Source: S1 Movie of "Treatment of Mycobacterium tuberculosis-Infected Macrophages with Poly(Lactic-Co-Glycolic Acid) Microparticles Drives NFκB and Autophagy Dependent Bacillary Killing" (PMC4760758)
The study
The authors make biodegradable PLGA microparticles (mean diameter about 2.2 µm), of a size meant for inhalation and uptake by lung macrophages in tuberculosis treatment. They test how particles without a drug affect cultured macrophages, with or without Mycobacterium tuberculosis.

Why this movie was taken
It is part of the tests of whether the particles engage the autophagy machinery. Live immortalised mouse bone marrow-derived macrophages stably expressing GFP-LC3 (green) were given PLGA microparticles loaded with the dye TRITC (red). LC3 is an autophagy protein: GFP-LC3 is diffuse in the cytoplasm, and its lipidated form marks autophagosome membranes. The caption mentions no infection or inhibitor. Single panel, confocal, one frame every 12.6 s for 4 min (20 frames). No clock or scale bar is printed; the time since the particles were added is not stated for this movie.

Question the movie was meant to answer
Where is GFP-LC3 relative to the microparticles as the macrophage interacts with them, and does this change over time?

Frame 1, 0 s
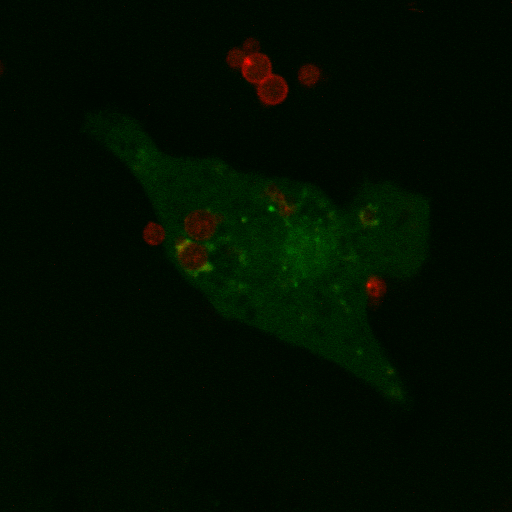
Macrophages engulf particles by wrapping them in plasma membrane, and the resulting phagosome matures by fusing with endosomes and lysosomes. LC3 can join in two known ways: lipidated directly onto the single phagosome membrane (LC3-associated phagocytosis), or on double-membraned autophagosomes that capture cytoplasm or damaged phagosomes. GFP-LC3 reports either as a local concentration above the soluble pool, but cannot tell them apart here. The movie asks whether drug-free PLGA particles attract LC3, and whether that recruitment is stable.

Uptake is already under way. The macrophage is spread, with two tapering extensions and a rounded lobe that could be part of it or a neighbour. Most GFP-LC3 is diffuse, with scattered puncta that are probably autophagosomes, as expected from basal autophagy. Two large particles appear to lie inside the cell near one margin, yet they differ: one carries uneven LC3-rich patches, while its neighbour has almost none. A small TRITC-positive body in the lobe has a broken LC3 ring. So recruitment is selective, perhaps reflecting phagosome age or damage. The patches also carry TRITC signal, possibly dye released from the particle; some equally bright LC3 puncta elsewhere carry none, so it is not spill-over from GFP. Irregular TRITC material just beneath the margin, between the large particles and the lobe, may be particle fragments or dye-filled compartments. Particles touching the cell edge and those lying free lack LC3, consistent with recruitment needing internalisation.

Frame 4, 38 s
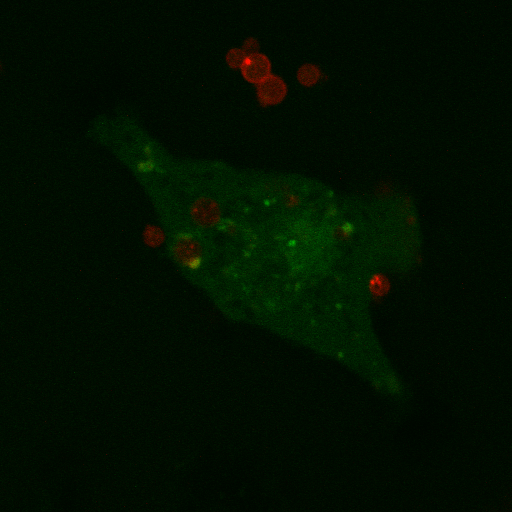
The macrophage is carrying its LC3-marked cargo inward. The small TRITC-positive body travels from the lobe to the cell body, mostly after the first 13 s, as the notch between them fills in; the lobe is therefore probably part of this cell. LC3 stays with the body throughout, although its broken ring becomes a cap on one side, so the marked membrane probably moves with the cargo. Microtubule motors commonly drive such transport, but cell contraction could contribute.

The two large particles move apart, which suggests separate compartments. LC3 still marks only one of them, now as a weak upper patch and a compact lower one, while the other stays almost bare despite LC3 structures nearby. LC3-rich vesicles with some TRITC signal also sharpen in the narrow extension, perhaps phagosome-derived compartments. The irregular TRITC material shrinks to a spot, but the free particles' profiles change too, so focus drift could explain this and some of the patch remodelling.

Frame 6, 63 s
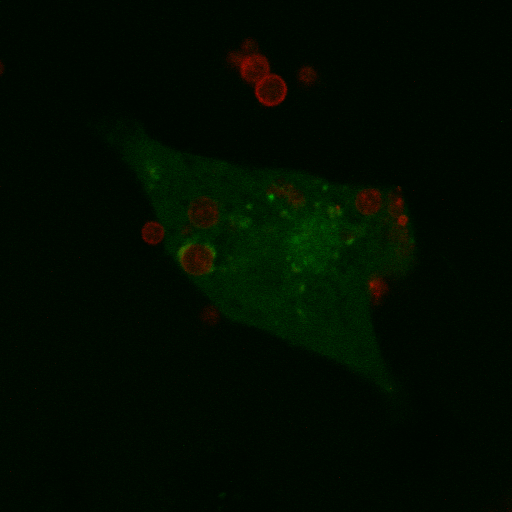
The macrophage is drawing a large particle in from its edge while keeping LC3 on one already inside. At 50 s the newcomer bulges from the notch between lobe and cell body, with GFP-LC3 cytoplasm along its inner side but almost none over its outer face; by 63 s it sits within the cell outline under a thin outer layer. This is probably a late stage of engulfment, though a particle already wrapped in very thin cytoplasm would look similar, and refocusing contributes because several lobe particles appear together. It has no LC3 coat, and neither does the equally large neighbour, which strengthens the case for selective recruitment.

On the coated particle, the two patches broaden along the rim by 50 s, and by 63 s LC3 hugs the half nearest the large neighbour while the far edge is nearly bare. The LC3-positive membrane therefore probably covers the phagosome unevenly. The particle shifts after 50 s, so rotation or refocusing could redistribute the coat, and new recruitment is not proven. The small LC3-capped body stops moving inward and its cap looks smaller; a second small TRITC-positive body nearby is also flanked by LC3. The irregular TRITC material returns, so its earlier shrinkage was probably a focus effect.

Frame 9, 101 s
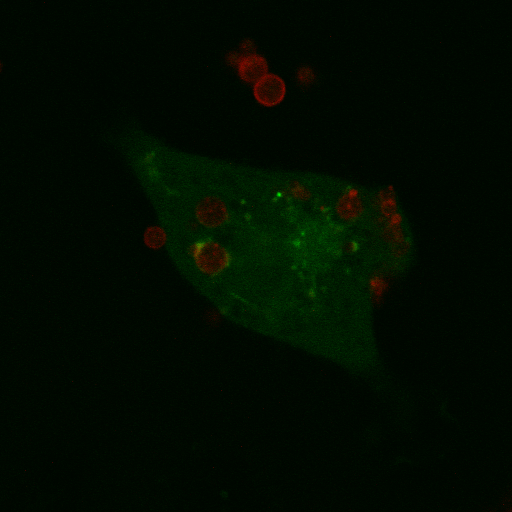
The macrophage completes the enclosure of the lobe particle and carries it inward. The cytoplasm over its outer face fills in from a faint layer at 63 s to an almost continuous surround by 101 s, as expected if engulfment has closed, although a rising optical section could add to this. The particle advances by about three quarters of its diameter, roughly three times as far as the nearest lobe margin retracts. An LC3 spot and a small TRITC-positive body lie at its outer side by 101 s, but it gains no coat. In macrophages fed bacteria or yeast, LC3 reached phagosomes 5-10 min after internalisation (PMC3901117), so a coat may not be due yet.

The coated particle and its uncoated neighbour also move inward while the margin beside them and the free particles barely move. This favours transport within the cytoplasm over cell contraction, and transport does not require visible LC3. The ends of both extensions fade, perhaps only because thin tips leave focus.

On the coated particle, LC3 shifts from a crescent to separate patches facing the margin and the cell centre. TRITC material bulges beside the margin-facing patch from 88 s, perhaps dye or a fragment in a loose phagosome, or an adjoining vesicle. The small body stays almost in place while its LC3 cap changes side and remains distinct, so rotation is plausible and progressive loss is not.

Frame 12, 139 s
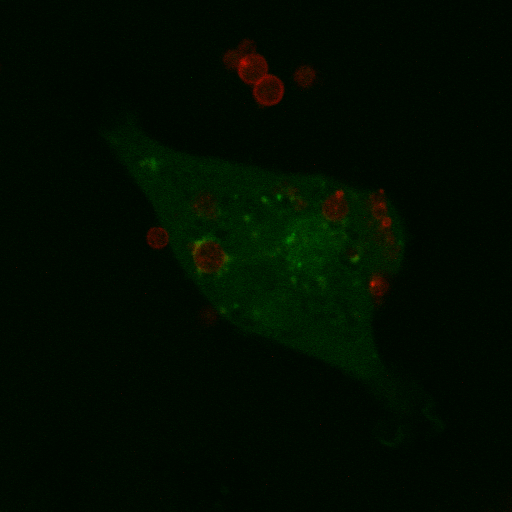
The macrophage holds LC3 on the same large phagosome as the coat changes shape. The patches facing the margin and the cell centre persist while small ones appear on the far side from 113 s, giving broken coverage around the particle. TRITC signal also bulges out under the patches, so the marked compartment probably holds material outside the sphere. More LC3-bearing membrane, lateral rearrangement or a different slice through an uneven coat could explain the change. Its large neighbour fades mainly after 113 s while the coated particle stays sharp, so it is probably moving in depth in a separate compartment; its LC3 status can no longer be judged well. An elongated LC3 strand near the margin, seen at 101-126 s, is no longer there at 139 s and may have been a tubular vesicle moving through the section.

The lobe margin retracts by only about half of the lobe particle's travel, so contraction can carry part of this movement but transport within the cell is likely to add the rest. LC3 puncta touch the particle's inner edge at 126-139 s without spreading into a coat. The small body drifts away from the lobe particle by roughly its own width, and its LC3 cap swings back to its earlier side, favouring rotation or rocking over loss. Both extensions become visible again, so their earlier fading was probably a focus effect, not retraction.

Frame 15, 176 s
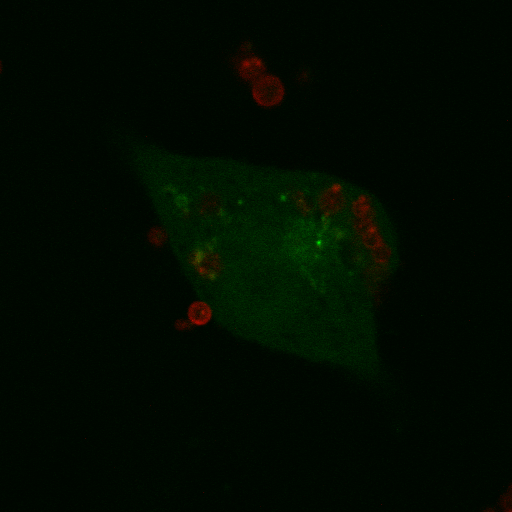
The macrophage draws LC3-positive vesicles out of its narrow extension toward the cell body. The pair barely moves until 151 s, then advances faster, and by 176 s one vesicle appears as a small hollow ring close to the uncoated large particle, which has nearly vanished at 164 s and is faintly back in the section. This pattern suggests motor-driven traffic, perhaps helped by contraction. An LC3-bright spot appears beside the nucleus at 164 s, and by 176 s weaker LC3 structures line up with it; it is probably a vesicle, or several, held near the centre of the microtubule array.

The coated phagosome keeps its margin-facing LC3 patch throughout. At 151-164 s a short LC3-positive strand with faint TRITC signal projects from its rim, perhaps a tubule or a vesicle docked there. Its particle looks smaller and broken at 176 s, but free particles change profile and the extensions fade too, so the section has probably moved toward its pole; PLGA degradation normally takes far longer. LC3 at this level suggests the coat extends in depth. The small body keeps its LC3 cap until 164 s, then leaves view, so loss cannot be inferred. The lobe particles, now clearer as a chain with cytoplasm on their outer side, still lack LC3 rings, as does a particle that comes sharply into focus against the outside of the cell at 164 s.

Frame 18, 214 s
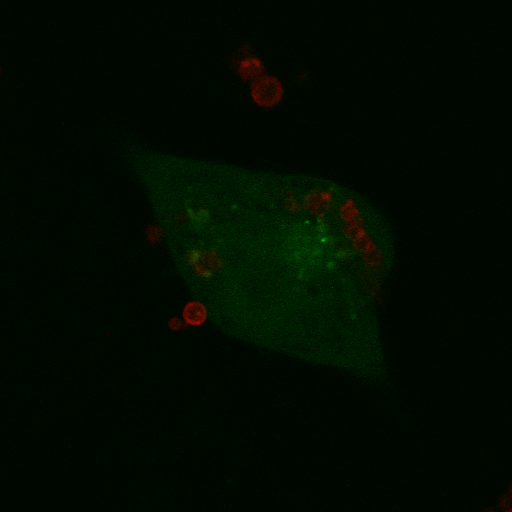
The macrophage brings LC3-positive vesicles from its extension onto the position of the large uncoated particle. The hollow ring becomes an irregular, cup-like cluster that by 189-214 s overlies the particle's faint, defocused profile, perhaps through deformation or tubulation. The vesicles may be docking on this phagosome or passing above or below it; one optical section cannot tell, so late LC3 recruitment to it can be neither shown nor excluded.

The lobe particle heads toward the juxtanuclear LC3 haze, fastest after 189 s, and travels about twice as far as the lobe margin retracts, so the case for its own transport strengthens. An LC3 patch touches its outer side, next to the small TRITC-positive body attached there, at 189-202 s but trails as the particle moves off, suggesting a passing vesicle rather than a coat. The bright juxtanuclear spot splits into a short row of puncta at 189-202 s and is compact again at 214 s. The number of puncta around it does not rise, so the frames do not show LC3 membranes accumulating there.

The large phagosome stays put and keeps its margin-facing and far-side LC3 patches. A bright TRITC spot lies between them, though it is dimmer at 214 s. Its particle regains a rounder outline, supporting refocusing over breakdown.

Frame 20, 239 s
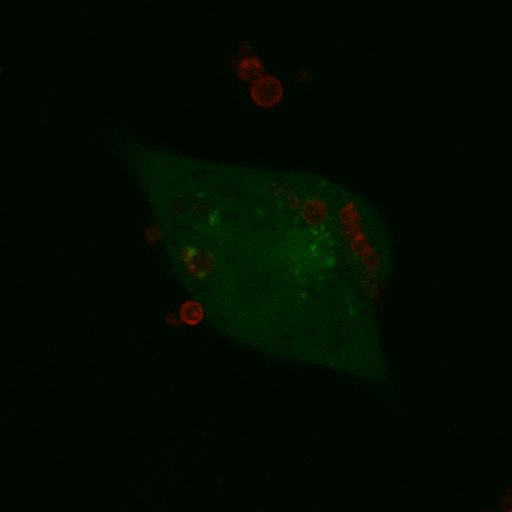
The macrophage ends the movie with LC3 still concentrated on the same large phagosome. Its margin-facing patch becomes more compact and overlies a small round TRITC-positive body, so part of this label may belong to an adjoining compartment; a weaker far-side patch also remains. The phagosome shifts slightly toward the margin as that edge moves outward, so it is probably carried with the cytoplasm.

The lobe particle continues inward and reaches the edge of the juxtanuclear LC3 cluster, with a few LC3 puncta against its inner side but still no clear ring. About three minutes after it was seen at the cell edge, nearness to LC3 vesicles has not brought visible coating. The juxtanuclear spot dims by 227 s, and a spot about as bright as other puncta lies close by at 239 s; a moving vesicle or a change of depth would explain this.

The cup-like cluster separates into puncta by 227 s and appears as one elongated body at 239 s, lying against the faint profile of the large uncoated particle. Vesicle regrouping or movement in depth could explain this, and contact is not proven.

Over four minutes, LC3 association is selective and lasting but uneven. How it began, and whether it marks phagosomal or autophagosomal membrane, remains unresolved.

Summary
Macrophages engulf particles into phagosomes, which mature as they fuse with endosomes and lysosomes. LC3 can join by lipidation directly onto the phagosome membrane or by way of autophagosomes. Here uptake is already under way at 0 s, with most GFP-LC3 diffuse and some in puncta. One large particle carries LC3 patches that appear as a crescent by 63 s, broken coverage at 139 s and compact patches at 176-239 s. Its similar-sized neighbour stays nearly bare until it fades after 113 s; LC3 vesicles from the narrow extension, moving from 151 s, overlie its faint profile by 189-214 s. A small TRITC-positive body moves from the lobe into the cell body by 38 s and keeps an LC3 cap until it leaves view after 164 s. Another large particle bulges from the lobe edge at 50 s, is surrounded by cytoplasm by 101 s, probably as engulfment finishes, and then travels to the juxtanuclear LC3 cluster by 239 s without a clear coat. Focus drift, with marked steps near 50 and 176 s, probably explains some of the shape changes.

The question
GFP-LC3 concentrates beside or around some particles but not others. On one large particle it persists for all four minutes while its distribution changes (0, 63, 139, 176 and 239 s); on the small body it persists until that body leaves view (0, 63 and 139 s). The lobe particle shows only passing contacts with LC3 puncta (126-139, 189-202 and 239 s), and particles outside or at the cell edge lack LC3. The movie answers the question partly. It shows selective, lasting association, but not its onset, because LC3 is already there at 0 s and the particle apparently taken up during the movie gains no coat. One drifting optical section cannot separate coat remodelling from rotation or refocusing, contact from overlap in depth, nor phagosomal from autophagosomal membrane.

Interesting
1. The macrophage marks one large particle while its close neighbour stays nearly bare (0-101 s). The two phagosomes may differ in age, damage or oxidase activity. I am fairly sure of the difference but not its cause. Timed uptake with galectin-3 and Rubicon reporters would help. ATG16L1 lacking the WD40 domain blocks LC3 lipidation on single membranes (PMC5813257), but ubiquitin on damaged vacuoles can also bind that domain (PMC9604538), so cells lacking ULK1 and electron microscopy should be compared with it.

2. LC3 patches on the coated particle overlap TRITC signal, TRITC material bulges beside them from 88 s, and a TRITC-positive body lies under one at 239 s. Dye or polymer may enter adjoining vesicles, or the phagosome may be loose or tubulating. The overlap is clear, and TRITC-free LC3 puncta of similar brightness argue against spill-over; the mechanism is a guess. Covalently bound dye, a membrane marker and correlative electron microscopy would test it.

3. From 50 to 239 s the lobe particle moves inward about twice as far as the lobe margin retracts, without a visible LC3 coat, so transport and coating may be independent. It may simply be too young: LC3 reached phagosomes 5-10 min after internalisation of bacteria or yeast (PMC3901117). I am moderately confident, since dim LC3 or depth could mislead. Longer, fast volumetric imaging with an outside-particle stain, nocodazole and dynein inhibition would help.

